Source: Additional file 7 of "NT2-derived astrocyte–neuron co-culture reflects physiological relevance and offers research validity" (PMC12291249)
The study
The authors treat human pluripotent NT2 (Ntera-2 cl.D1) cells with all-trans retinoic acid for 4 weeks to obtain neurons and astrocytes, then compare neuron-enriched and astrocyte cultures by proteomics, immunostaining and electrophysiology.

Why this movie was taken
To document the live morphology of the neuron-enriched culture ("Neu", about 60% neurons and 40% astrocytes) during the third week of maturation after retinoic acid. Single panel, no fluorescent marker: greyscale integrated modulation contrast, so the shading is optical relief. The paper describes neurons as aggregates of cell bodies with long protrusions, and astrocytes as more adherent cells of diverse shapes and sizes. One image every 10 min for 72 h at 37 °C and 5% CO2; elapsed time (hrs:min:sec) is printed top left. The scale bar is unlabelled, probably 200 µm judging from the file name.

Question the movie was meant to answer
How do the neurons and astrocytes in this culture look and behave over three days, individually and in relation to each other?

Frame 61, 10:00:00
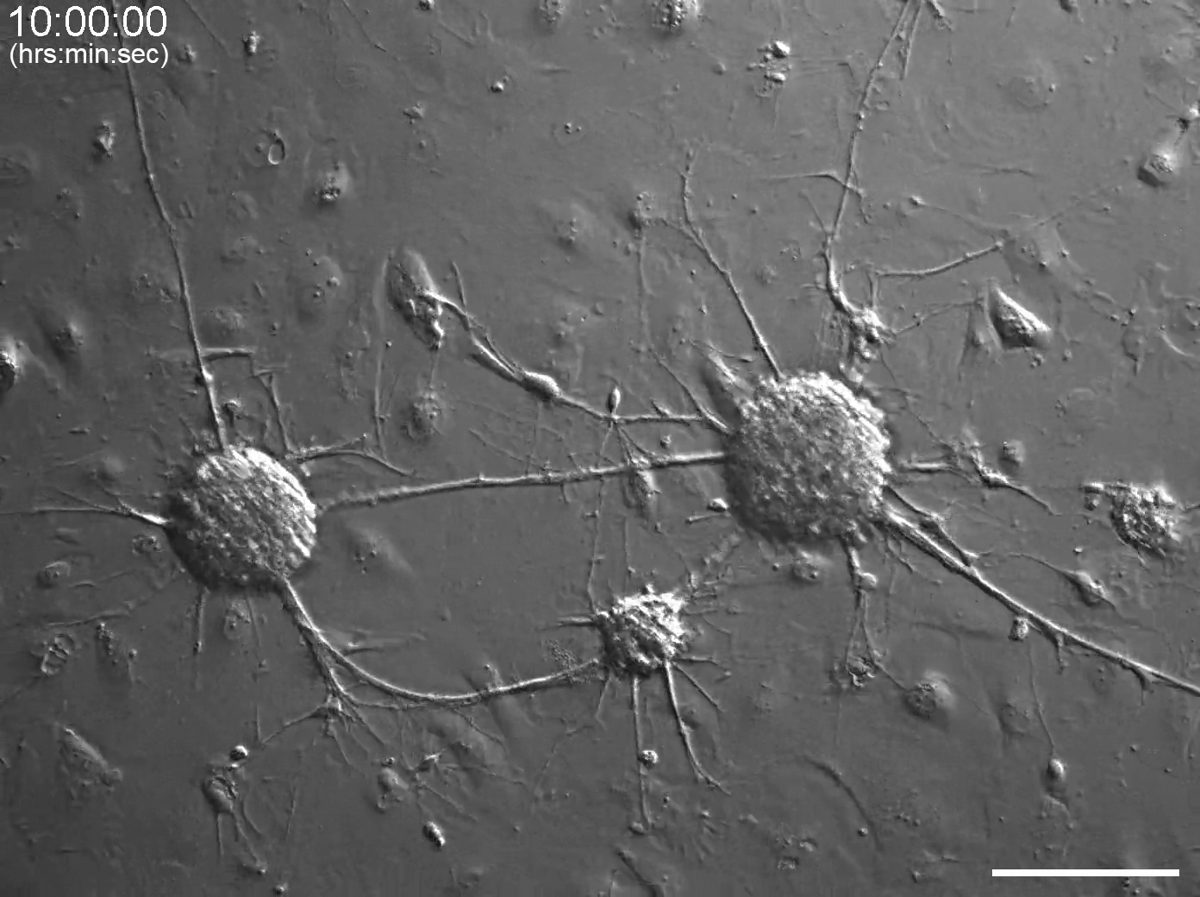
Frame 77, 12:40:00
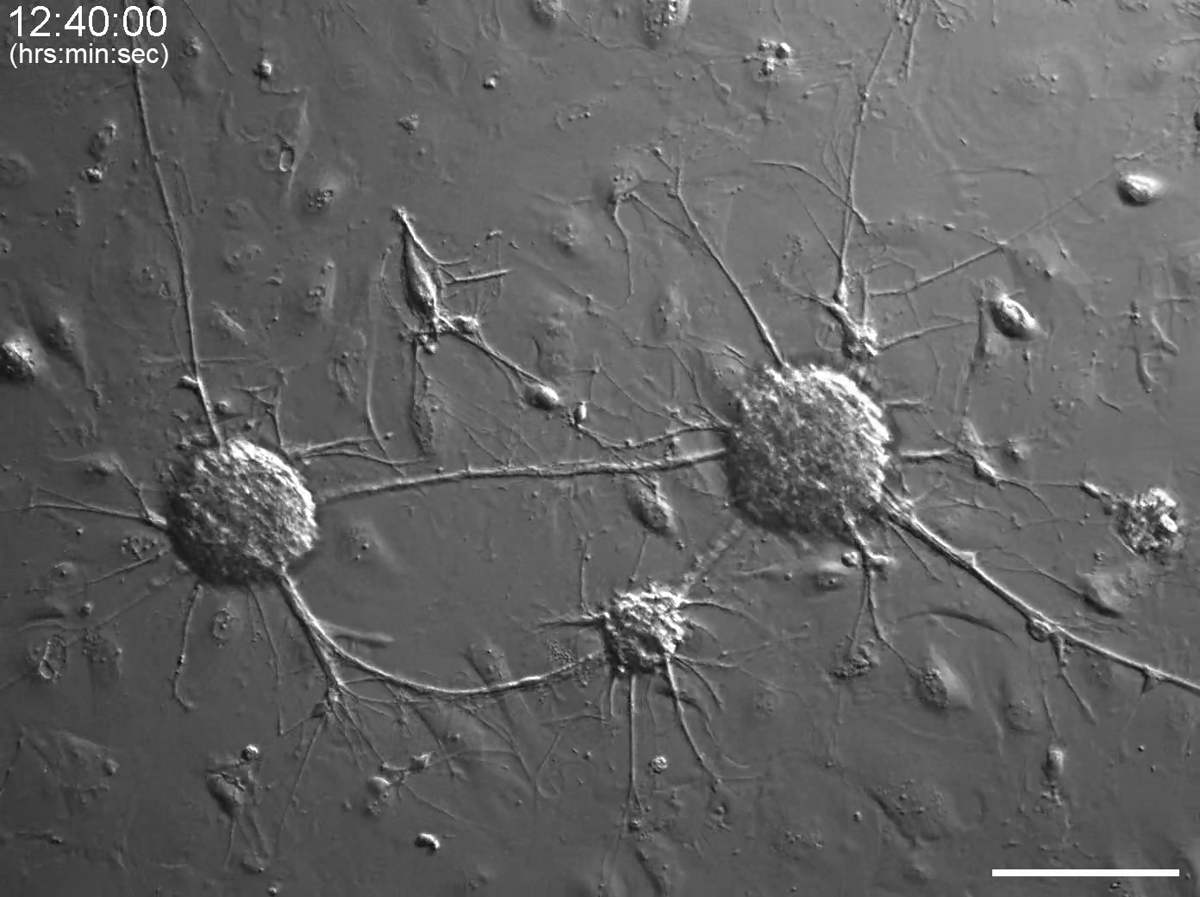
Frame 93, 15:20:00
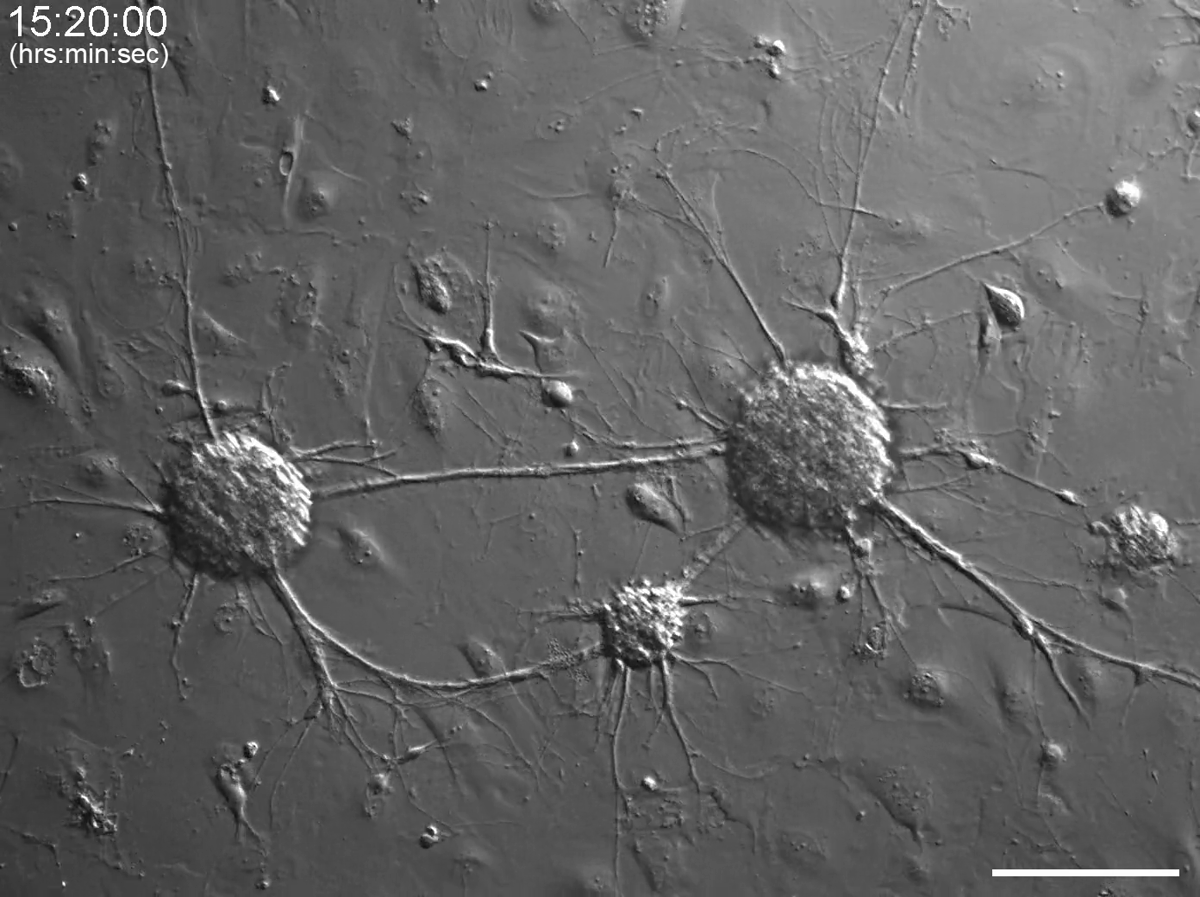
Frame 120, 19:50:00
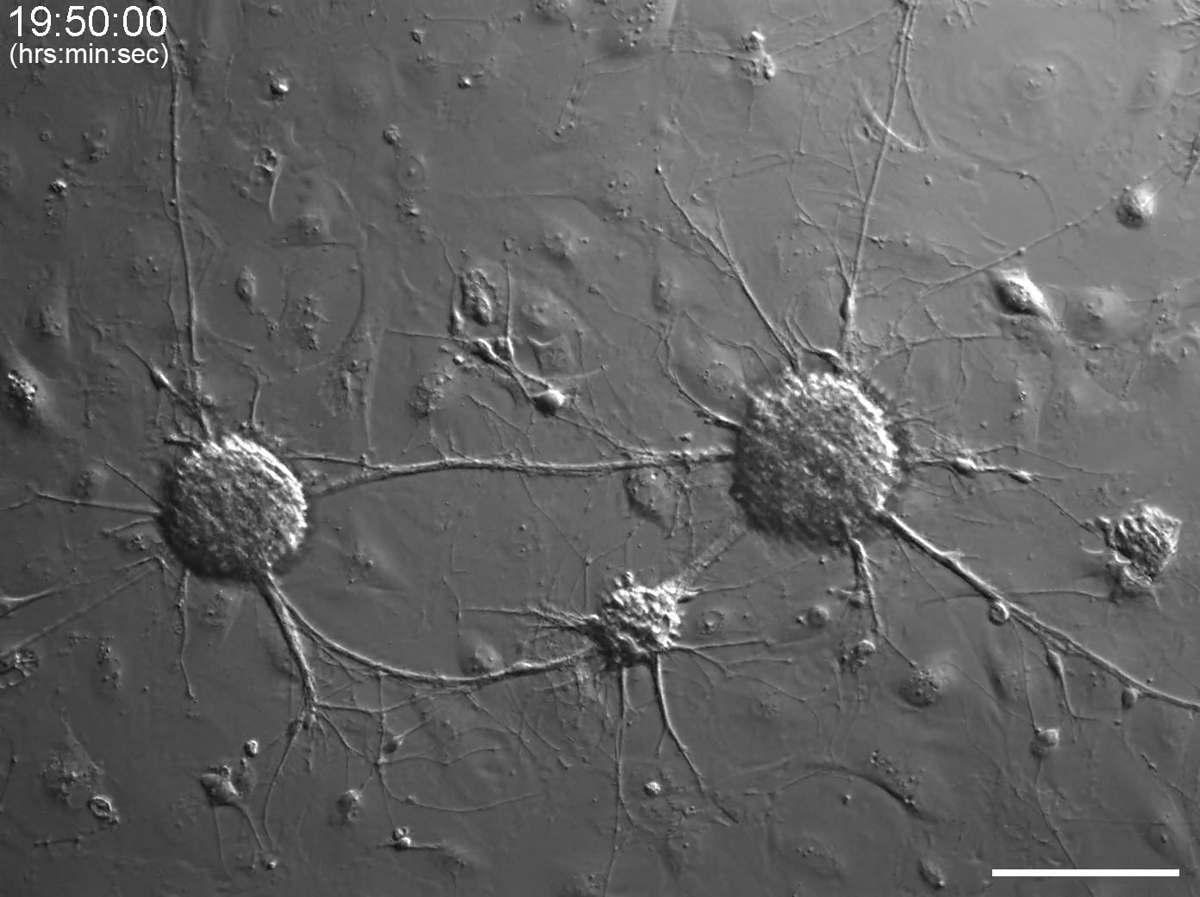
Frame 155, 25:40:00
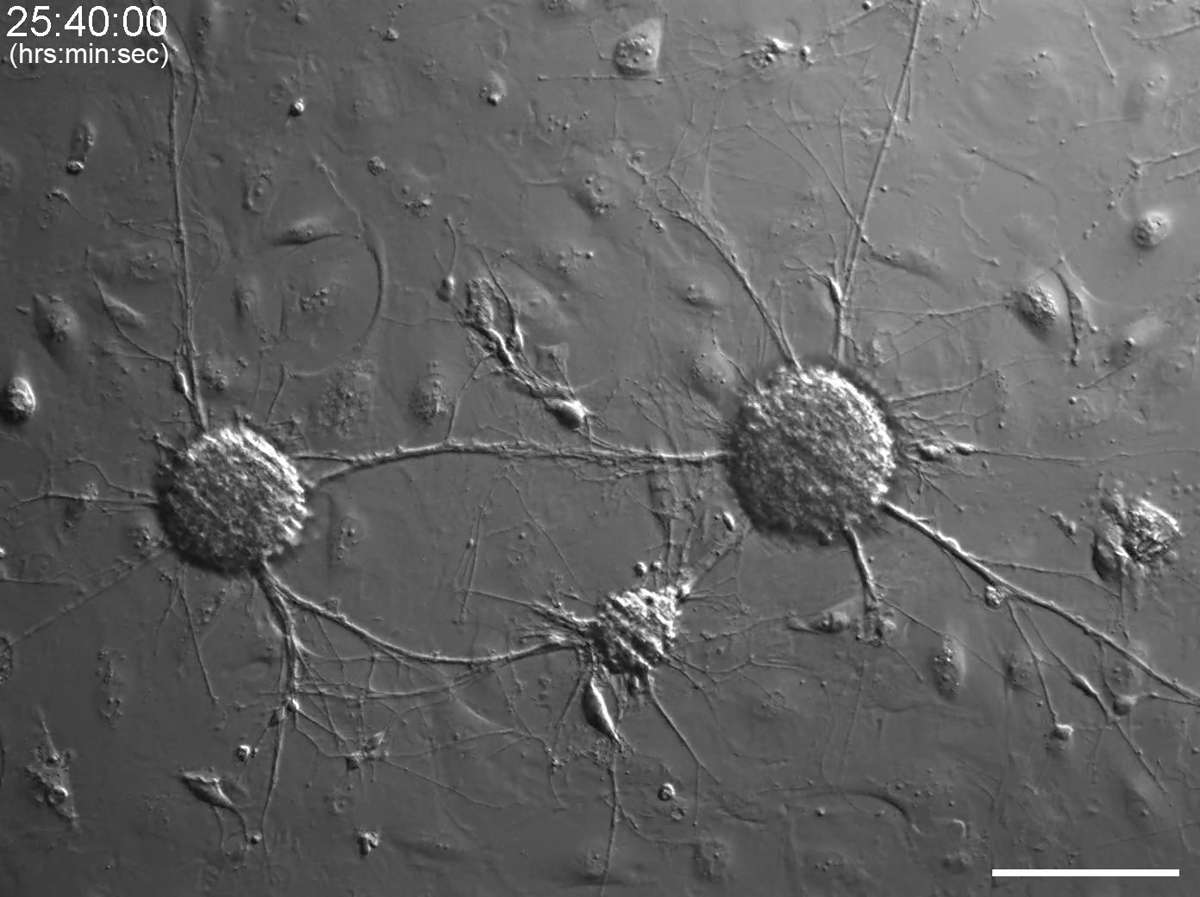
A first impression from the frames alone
One cell appears to join a cable, ride it inward, leave it and move to another cable. Seen: a small oval body beside the thick cable in the first hours is on it by about 12:40 and lies progressively closer to the aggregate up to 43:10. At 45:10 it is off the cable, at 46:10 it is a granular cell between the two cables, and by about 49-50 h a rounded body sits at the short cable's tip. The notes describe the rider as a probable migrating neuron and the crossing cell as a separate cell of uncertain type; positions in the sheets suggest they are the same. Inference: a neurite-guided migrant can leave its track and cross open substrate, so it may be a glial or progenitor cell and not a neuron. The ride looks slow overall, with a faster phase around 35-40 h.

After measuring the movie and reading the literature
One cell leaves a nerve cable for another
In a culture of human nerve and support cells, one small granular cell sat beside a thick bundle of nerve fibres for almost two days, crept slowly inward along it, then let go and crossed to the tip of a neighbouring bundle in about three hours.

What cannot be settled comes first: this is one cell (1 of 1 followed), without a marker, in one field. Its type, and what made it leave, are untested. The other two movies have no comparable cables, and a sparse look elsewhere in this movie found no second case.

The reader suspected that a body riding the thick cable and a granular cell later seen between two cables were the same cell. They are. In consecutive frames from 266 one granular body separates from the cable's flank and moves down and left. Nothing stays behind and no other cell appears. At frames 283-290 it thins into a smear at the short cable's tip, where a compact body is seen from about frame 292. That last link is probable only, because the tip already had its own knob and debris.

Two details change. The cell did not join at 12:40: it touched the cable from the first frame, moved off by some 15 µm around 6 h and came back. And the ride was slow, with almost no progress in the first 15 h; distance to the aggregate then fell from 282 to 194 µm by 44 h. It slipped past a fixed bead on the cable, the gap shrinking from 85 to 48 µm, so it was not merely carried. The faster phase near 35-40 h holds in every reference (6.4-8.4 µm/h); slower phases depend on the reference chosen.

The departure is clearest: about 80 µm in 3.3 h, 24-26 µm/h in all four references, whereas two nearby flat cells never exceeded 23 µm over such windows. A protrusion pointed towards the short cable and a flat strip trailed behind. I infer active crawling.

A glial or progenitor cell is my leading guess, no more. The body looks larger than NT2 neuron somata (8 µm) and near or above astrocyte somata (19 µm), but its measured size runs from 15 to 34 µm with threshold, and a clump of neurons is possible. Leaving a track does not itself exclude a neuron. 'Open substrate' is too strong: a thin filament joined the two sites for about five hours beforehand, though the cell travelled below its line.

The paper describes the movie only as spheres forming with astrocytes taking part; Figs 1, 8, S1 and S5A do not show the event. The nearest paper opened, PMC4024314, shows a labelled cell moving along neurite bundles. Only the transfer between bundles is left, and I read passages, not whole papers. A real single example of an ordinary kind of behaviour.

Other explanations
1. Migrating neuron, the filament being its own leading process and the soma following. For: filament present about 5 h before departure; trailing strand. Against: large granular soma, path below the filament, broad flat strip behind. About 25%.

2. A clump of two or three small neurons moving together. Would explain the size; not excluded without nuclei. About 12%.

3. A dying or debris-laden body dragged by neurites or by an unseen flat cell. For: granular look, smear at f283-290, flattening after f308. Against: it extends a protrusion, leaves a trailing strip, and a compact body is seen at the tip for about 2.5 h. About 12%.

4. Drift, cable sliding or identity swap as the whole explanation: under 3% for the departure. Cable movement may still contribute to the ride, where references disagree.

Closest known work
PMC4024314 (opened at passages) is nearest: a GFP-labelled neurosphere-derived cell in mouse myelinating cultures contacts a bundle of neurites and moves continually along it; astrocyte-like cells send leading processes to fascicles. Same: time-lapse of a cell travelling on neurite bundles. Differs: mouse, labelled; the passages read do not describe release and transfer to a second bundle. What is left as new is only that release and transfer, seen once, in a human NT2 culture.

PMC3241675 (opened at passages) and PMC3445819 (opened, only its opening passages returned): Schwann cells migrate along sympathetic axons. Differs: peripheral glia; no switching in the passages read.

PMC6503361 (opened at passages): glioma stem cells migrate along and around axon bundles. Differs: tumour cells in tissue.

PMC3222678 (opened at passages): neurons cluster as neurites fasciculate. Differs: no bundle switch in the passages read.

PMC3342170 (opened at passages): NT2 clusters, tracts and soma sizes; no migration in the passages read.

PMC4245908 (abstract excerpt only): axophilic migration of GnRH neurons.

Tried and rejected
Unseeded template tracking slid from the body onto the cable; replaced by key points checked by eye. The first drift estimate with integer blocks gave smaller values; replaced by a subpixel mode. The two still disagree with the larger upward shift of the flat cells, so slow ride speeds are given as ranges. The automatic ridge followed a side branch beyond x of about 1050; used only near the body. Frame-to-frame NCC jumps by several px while the body touches the cable; no instantaneous speeds reported. My first size, 19 µm from two frames at one threshold, is withdrawn: the four-threshold test gives 15-34 µm, which weakens the glial argument. A search for a second case in the main movie found none, but it was a sparse look by eye.

